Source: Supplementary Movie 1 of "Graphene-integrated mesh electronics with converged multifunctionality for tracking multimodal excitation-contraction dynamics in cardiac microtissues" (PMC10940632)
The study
The authors differentiate cardiomyocytes from human embryonic stem cells (H9 line) and seed them on a Matrigel-embedded, very thin, flexible mesh carrying graphene transistor sensors. The cell sheet folds around the mesh to form a three-dimensional cardiac microtissue, from which the sensors are meant to record electrical and mechanical activity.

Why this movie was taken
It is part of the basic description of the living tissue cultured with the mesh. It is a single-panel light-microscope view with no fluorescent marker stated; no drug or hypoxia treatment is mentioned for it. The text cites it beside a still image of a microtissue after 30 days of development, but the exact age of the filmed tissue is not stated. The frame interval and real duration are not given, and no clock is printed. Scale bar 200 µm. The ribbons of the mesh are about 20 µm wide and are not labelled in the frames.

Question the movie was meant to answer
Does the tissue cultured with the mesh move, and if so, which parts move and with what pattern in time?

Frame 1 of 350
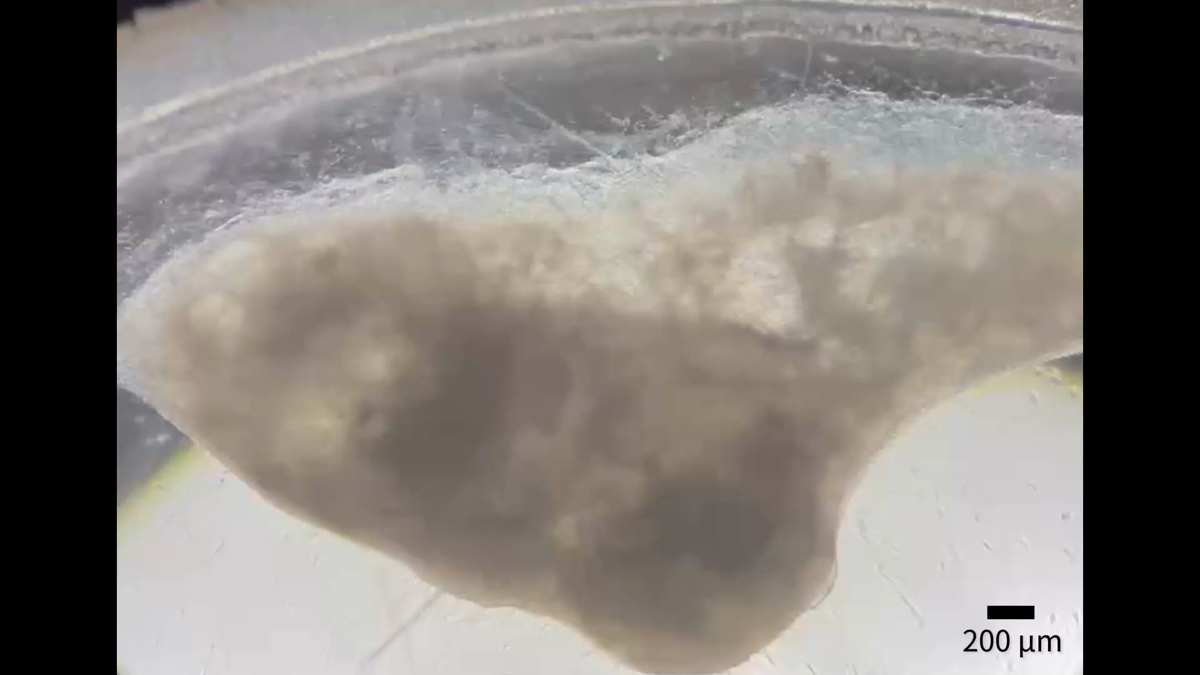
The tissue is a millimetre-scale mass of cardiomyocytes derived from human embryonic stem cells, probably with some non-muscle cells, grown around a flexible sensor mesh. In such cells, pacemaker-like depolarisation normally opens L-type calcium channels; the entering calcium releases some more from the sarcoplasmic reticulum, and calcium binding to troponin lets myosin pull on actin. Early human cells are thought to rely mainly on calcium crossing the surface membrane, with the store contributing more as they mature (PMC3477113). Gap junctions pass the depolarisation from cell to cell, so a well-coupled tissue shortens almost together, then relaxes as calcium is pumped away. The movie tests whether this tissue moves, which parts do, and whether the motion repeats, without any label for voltage or calcium.

Here the cells form one continuous body about 4 mm long, running out of view at one end. Its dense regions block transmitted light, as expected where the sheet has folded or piled up, while paler patches are probably thinner. The free margin is smooth and rounded into a lobe, consistent with cohesive tissue under tension. Along the dish-wall side lies a pale, fibrous fringe, perhaps matrix or a thin cell layer, which could tether that edge and leave the lobe freer to move. I cannot identify mesh ribbons. A single frame cannot show whether the muscle is contracted or relaxed, so this is only the reference shape.

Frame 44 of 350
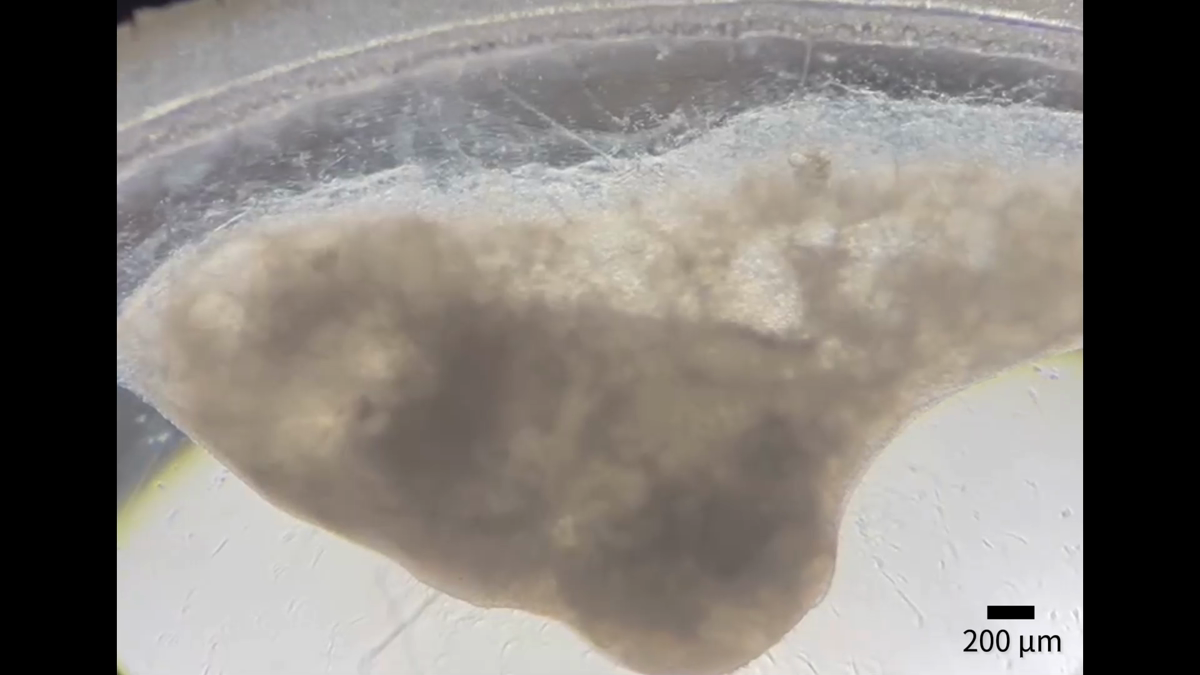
The cardiac tissue beats in this interval. It starts already shortened and relaxes over the first five frames or so, rests for about 20 frames, then completes one whole twitch. From about frame 24 the lobe is drawn in, with its side facing the concave margin bulging over a small notch; that side has moved by nearly 40 µm at frame 28 and is back at rest by about frame 34. Nearby dish scratches do not share the movement. A fast pull and a somewhat slower release are what calcium-triggered cross-bridge cycling, followed by calcium removal and elastic recoil, would produce, although neither calcium nor force is reported here.

The twitch is not confined to the lobe. The long arm moves about 15 µm toward the middle of the tissue, the free margin between the lobe and the tapered end slides about 20 µm toward the lobe, and the margin of the tapered end follows by about 10 µm. These movements rise together, so the muscle is probably electrically coupled over millimetres, though passive pulling could carry part of it. The fringe moves by only a few micrometres, as if that side were anchored. The two relaxations lie about 28 frames apart, a first hint of a rhythm.

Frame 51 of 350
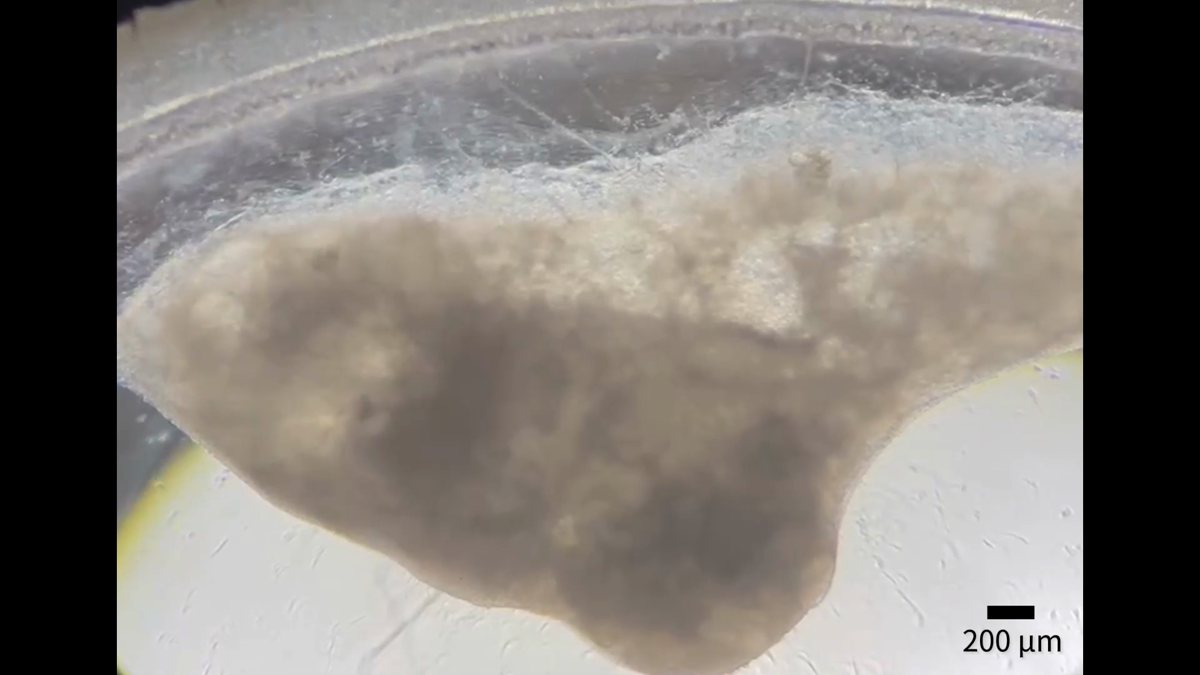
The cardiac tissue is mechanically quiet over this interval, as expected between beats. Almost every successive frame is available here; the lobe, the arm and the free margin keep their outlines, and the patches near the tapered end keep their spacing. The last twitch peaked about 23 frames ago, so this is late in the rest phase: calcium is probably low and few cross-bridges are cycling, while pacemaker-like cells depolarise slowly toward threshold. If the spacing seen so far holds, the next contraction is due within several frames. Without a known frame interval, the pause cannot be converted into a beat rate.

Near the end, the bright edge of the light field beside the tapered end starts to widen and shift while the adjoining tissue margin stays put. This is an optical change, not shortening, and it comes while the muscle is still.

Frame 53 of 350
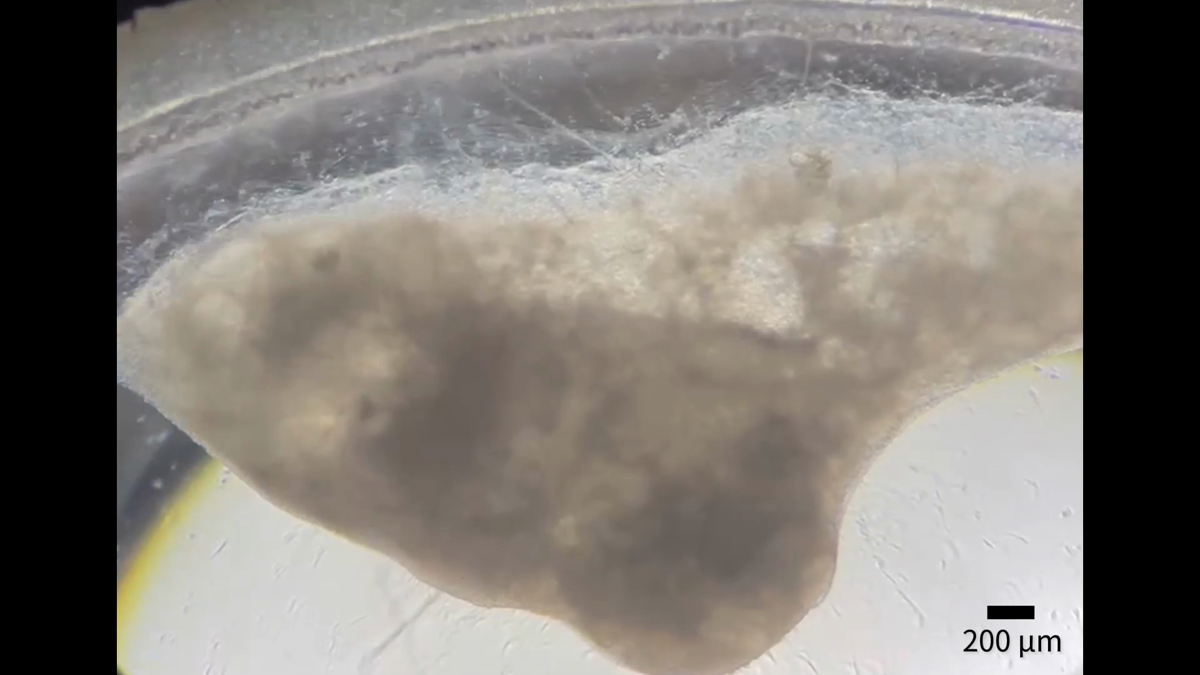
The cardiac tissue remains at rest. The two dark spots and the pale round patch in the tapered end stay the same distance apart, and the lobe, its notch and the concave margin hold their outlines, so cross-bridges are not visibly pulling any part of the tissue. This is about 25 frames after the last peak, close to the end of the rest phase if the earlier spacing repeats.

The edge of the light field retreats by more than 100 µm beneath the tapered end, whose tissue looks paler and one of whose dark spots looks crisper. More oblique lighting explains this better than cell thinning or a calcium-driven change. Because the retreat comes before any muscle movement, a beat in progress cannot have caused it; a shift of the illumination, the camera or the liquid surface is likelier.

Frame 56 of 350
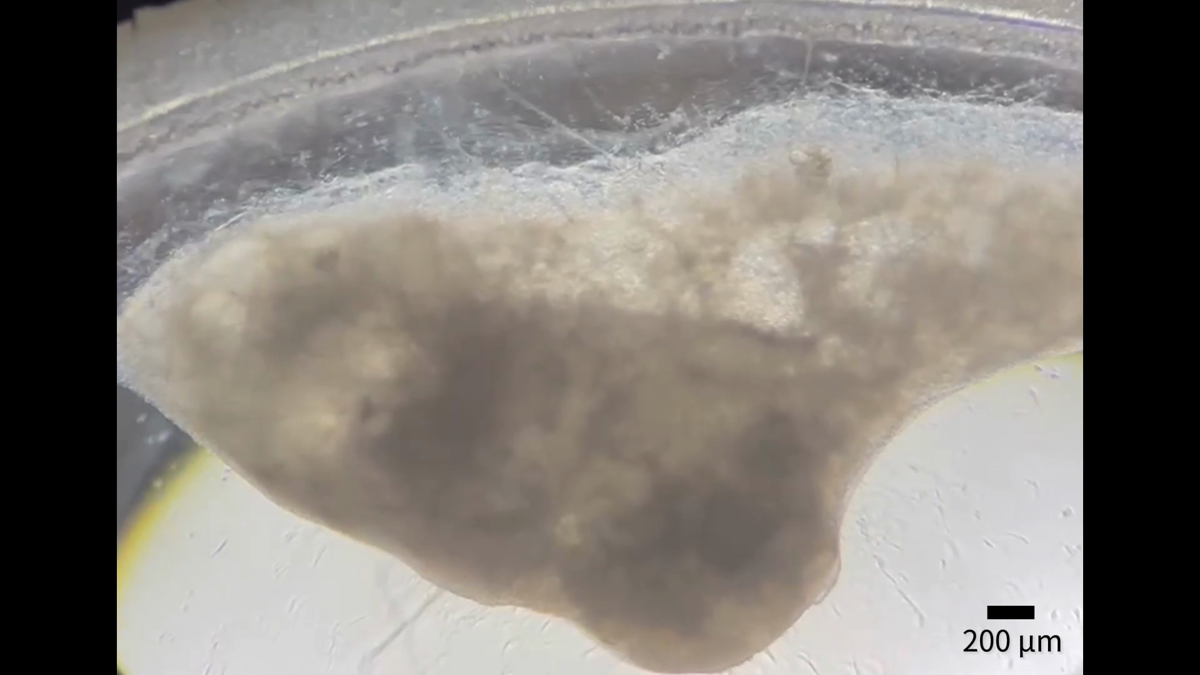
The whole tissue is now contracting. In the last two or three frames the lobe's side facing the concave margin rises by about 35 µm and bulges over its notch, and the lobe's tip draws up inside the view, while nearby dish marks stay fixed. At the same time the arm moves about 10 µm toward the middle of the tissue, the free margin beside the lobe slides about 13 µm toward it, and the margin of the tapered end follows by somewhat less than 10 µm. This near-simultaneous inward pull fits an action potential spreading through gap junctions and starting a calcium rise across the muscle, with the lobe freer to move than the fringe-bordered side. It begins about 29 frames after the previous twitch began, so spontaneous, regular beating is already the simplest reading.

The light edge beside the tapered end moves back outward as the muscle shortens. Its retreat had started while the tissue was still resting, so the beat cannot explain that first step, and the return may coincide only by chance.

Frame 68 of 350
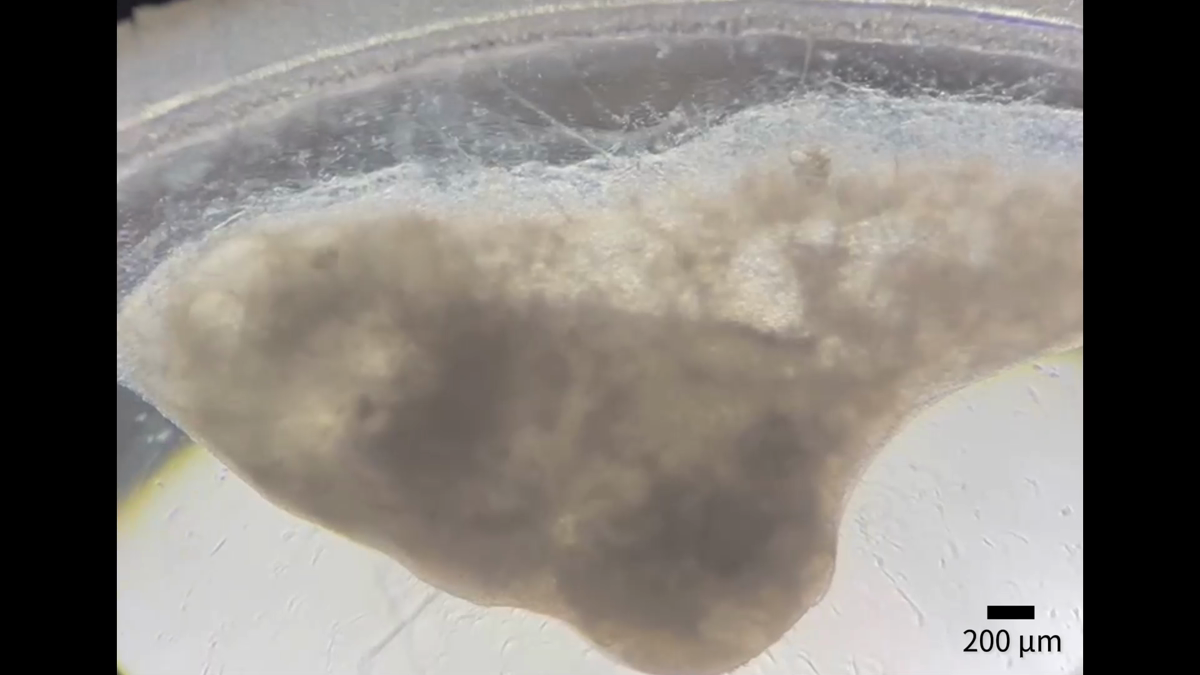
The tissue reaches the peak of its twitch and then relaxes. The lobe is drawn in furthest at frames 57–58, where its side facing the concave margin has moved by about 45 µm, and it is back near its resting shape by about frame 63. The arm, the free margin beside the lobe and the margin of the tapered end return over the same frames, while dish marks stay fixed, so this is muscle relaxing across the tissue rather than the view shifting. Probably calcium is being pumped into the sarcoplasmic reticulum and out of the cells, so cross-bridges detach and stretched matrix and muscle recoil. In related stem-cell-derived cardiomyocytes, motion can start to fall slightly before the calcium signal, which has a longer tail (PMC5754453), so the end of movement need not mark the end of the calcium rise.

From start to full relaxation the beat takes roughly nine frames, about a third of the spacing between beats; the rest of the interval is pause.

The light edge moves outward, partly returns around frames 62–65 and then settles, while the muscle is finishing its relaxation and resting. It keeps its own timing.

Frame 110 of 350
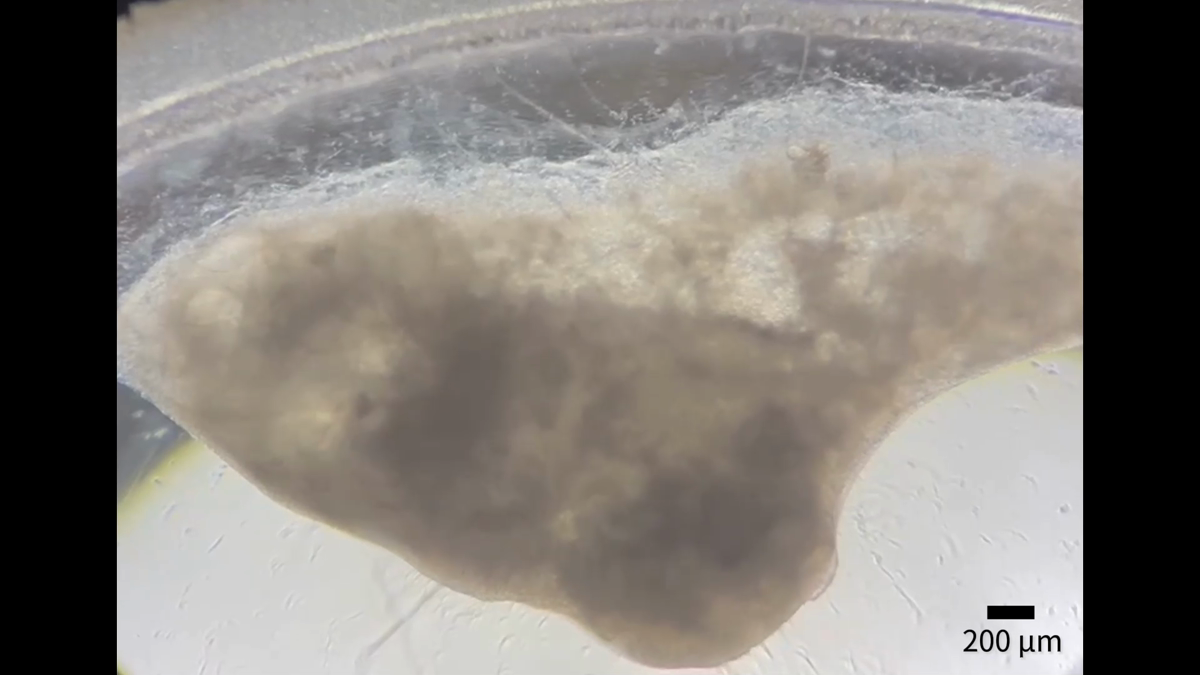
The tissue beats once completely and is at the peak of a second beat as the interval ends. The first runs from about frame 80 to 89, peaking near 83–84, and the second starts near 107 and peaks at 109–110. In each, the lobe's side facing the concave margin moves in by about 30 µm and bulges over the notch, the arm moves about 13 µm toward the middle, and the free margin between lobe and tapered end slides nearly 20 µm toward the lobe; nearby dish scratches stay put. Onsets are 26–27 frames apart, close to the earlier spacing. Such a repeat is best explained by one dominant pacemaker-like group whose depolarisation reaches threshold at a steady pace and spreads through coupled muscle.

The margin of the tapered end is also drawn about 10 µm inward with each beat. Its interior spots move by only about 4 µm, which is why they can look still. The knot beside the fringe rises about 5 µm toward the wall with the beat, so the wall side is pulled only weakly, as would be expected if the fringe anchors it. A brief shift of tapered end, knot and wall marks together near frame 73 falls between beats and is optical.

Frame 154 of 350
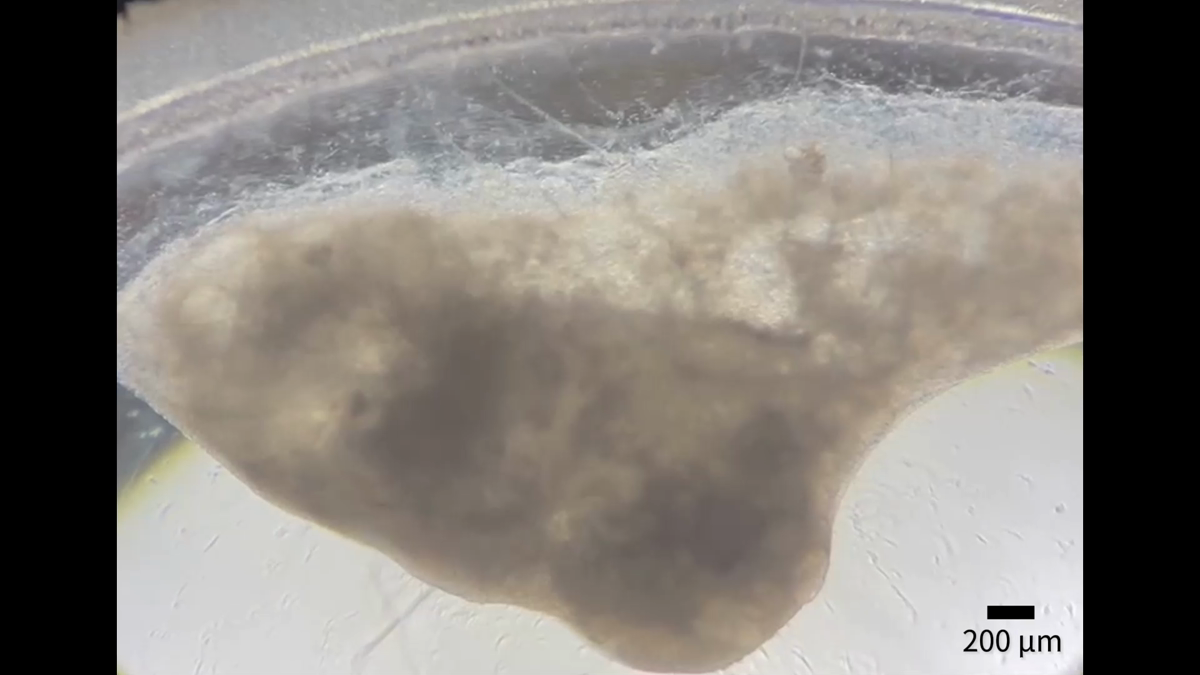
The tissue relaxes from the beat seen at the start, rests, beats once more and rests again. The lobe's bulge and notch smooth out by about frame 116. A second contraction then runs from about 136 to 144, peaking at 139–140, when the lobe's side facing the concave margin again moves in by about 30 µm. The arm, the free margin and the tapered end's margin move toward the middle in the same frames, by about 13, 19 and 10 µm, while nearby dish scratches do not share it. Onsets are 29–30 frames apart, within the small variation of the earlier spacing, so the pacemaker is regular to within a few frames.

This supports contraction that reaches from the arm to the tapered end, with the lobe moving most because it is least held. How much of the tapered end's movement is its own shortening and how much is pulling by its neighbour cannot be separated here.

By the end, the tapered end's dark spots and pale patch sit roughly 20 µm farther from the tissue's centre, but dish scratches have shifted by the same amount, so that lasting change is drift of the view rather than recoil.

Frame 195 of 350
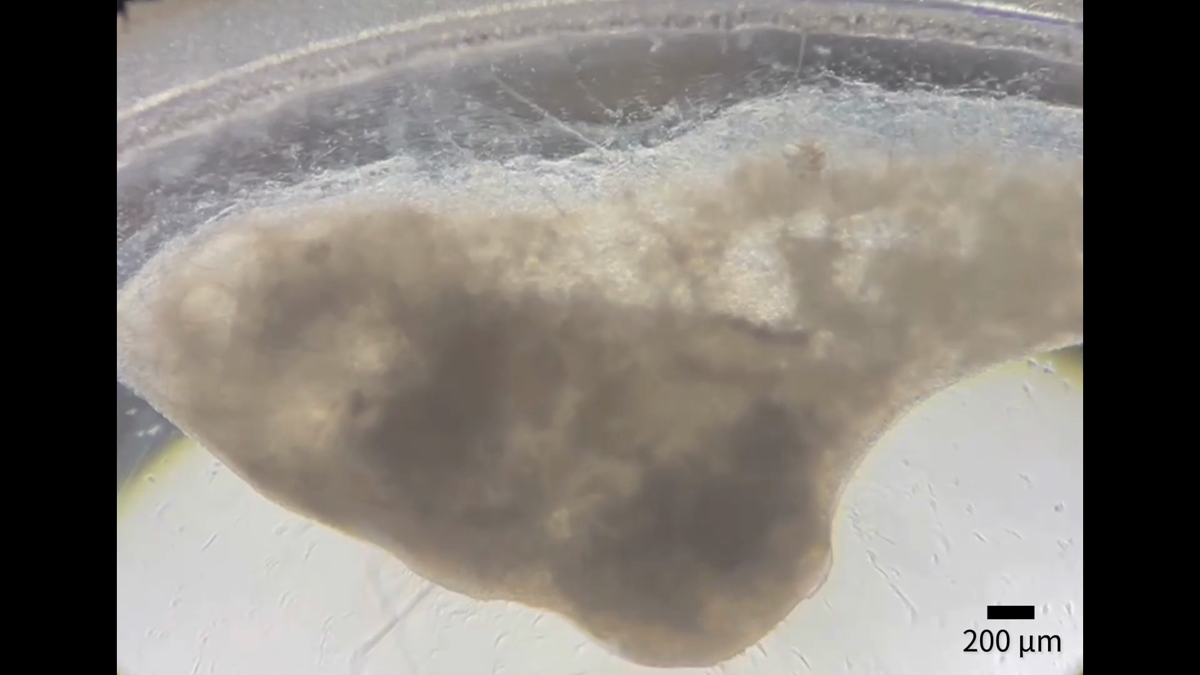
The tissue beats twice here, and each time most of it moves. The first contraction runs from about frame 164 to 172, peaking at 167; the second starts near 192 and peaks at the end of the interval. The lobe's side facing the concave margin moves in by 30–35 µm over its notch, then extends and rests before the same shape returns, while nearby dish scratches stay fixed. Onsets are about 28 frames apart. A long rest between brief contractions fits pacemaker-like cells slowly depolarising to threshold, then triggering a calcium rise in coupled muscle.

With each beat the arm shifts 13–15 µm toward the middle, the free margin slides nearly 20 µm toward the lobe, and the tapered end's margin is drawn inward by roughly 10 µm. The tapered end's interior spots move only 3–5 µm, so the pull is strongest along the free edge. The knot beside the fringe rises 7–8 µm toward the wall with both beats, so even the better-anchored side is tugged. The dimming beneath the arm near the second beat starts earlier and follows the light, and is not needed to explain these movements.

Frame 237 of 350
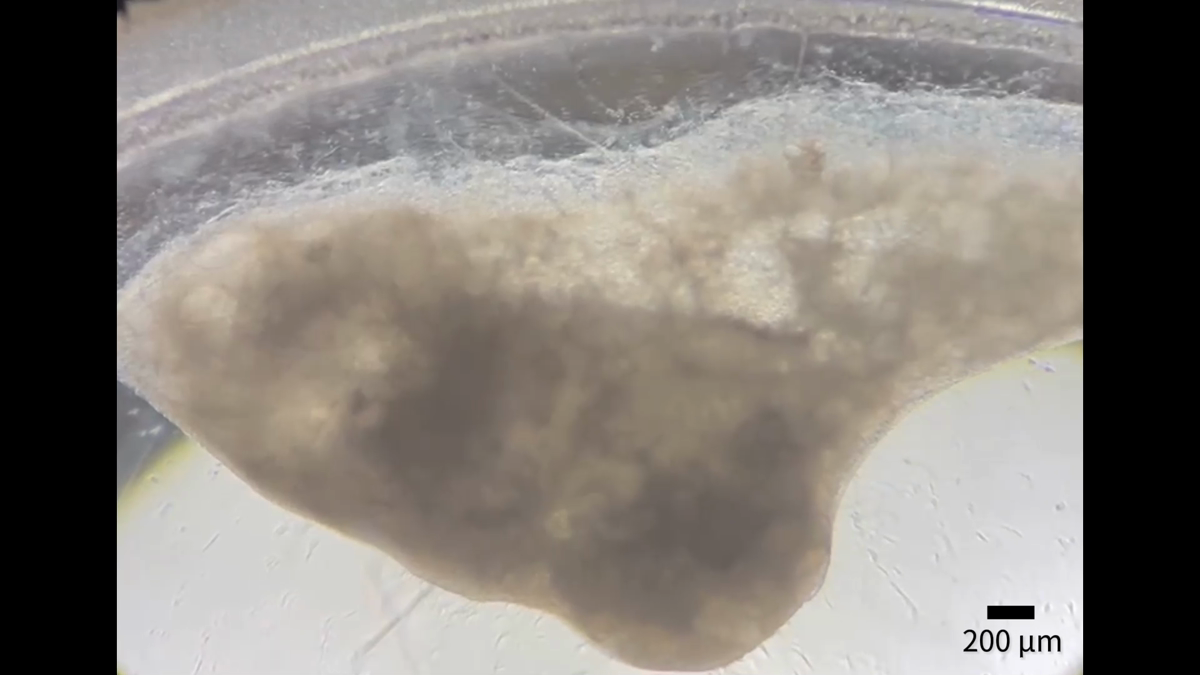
The tissue completes another contraction cycle, and the regular spacing continues. The lobe relaxes from its shortening at the start and is nearly at rest by about frame 203. It contracts again from about 219 to 227, peaking at 222–223, when its side facing the concave margin has moved in by about 40 µm, then rests to the end. The two onsets are about 27 frames apart. Spacing this steady favours one dominant pacemaker-like group driving coupled cardiomyocytes, rather than independent patches firing at random.

The beat again takes in the whole visible body. In the frames when the lobe shortens, the arm moves about 15 µm toward the middle, the free margin slides 18–19 µm toward the lobe, and the tapered end's margin shifts nearly 10 µm inward; all then return together while dish scratches stay still. Random, uncoupled patches would not move in step like this.

The light edge beneath the arm darkens as the lobe relaxes from the first shortening, and again both near and after the second. With no fixed delay, it does not report the beat.

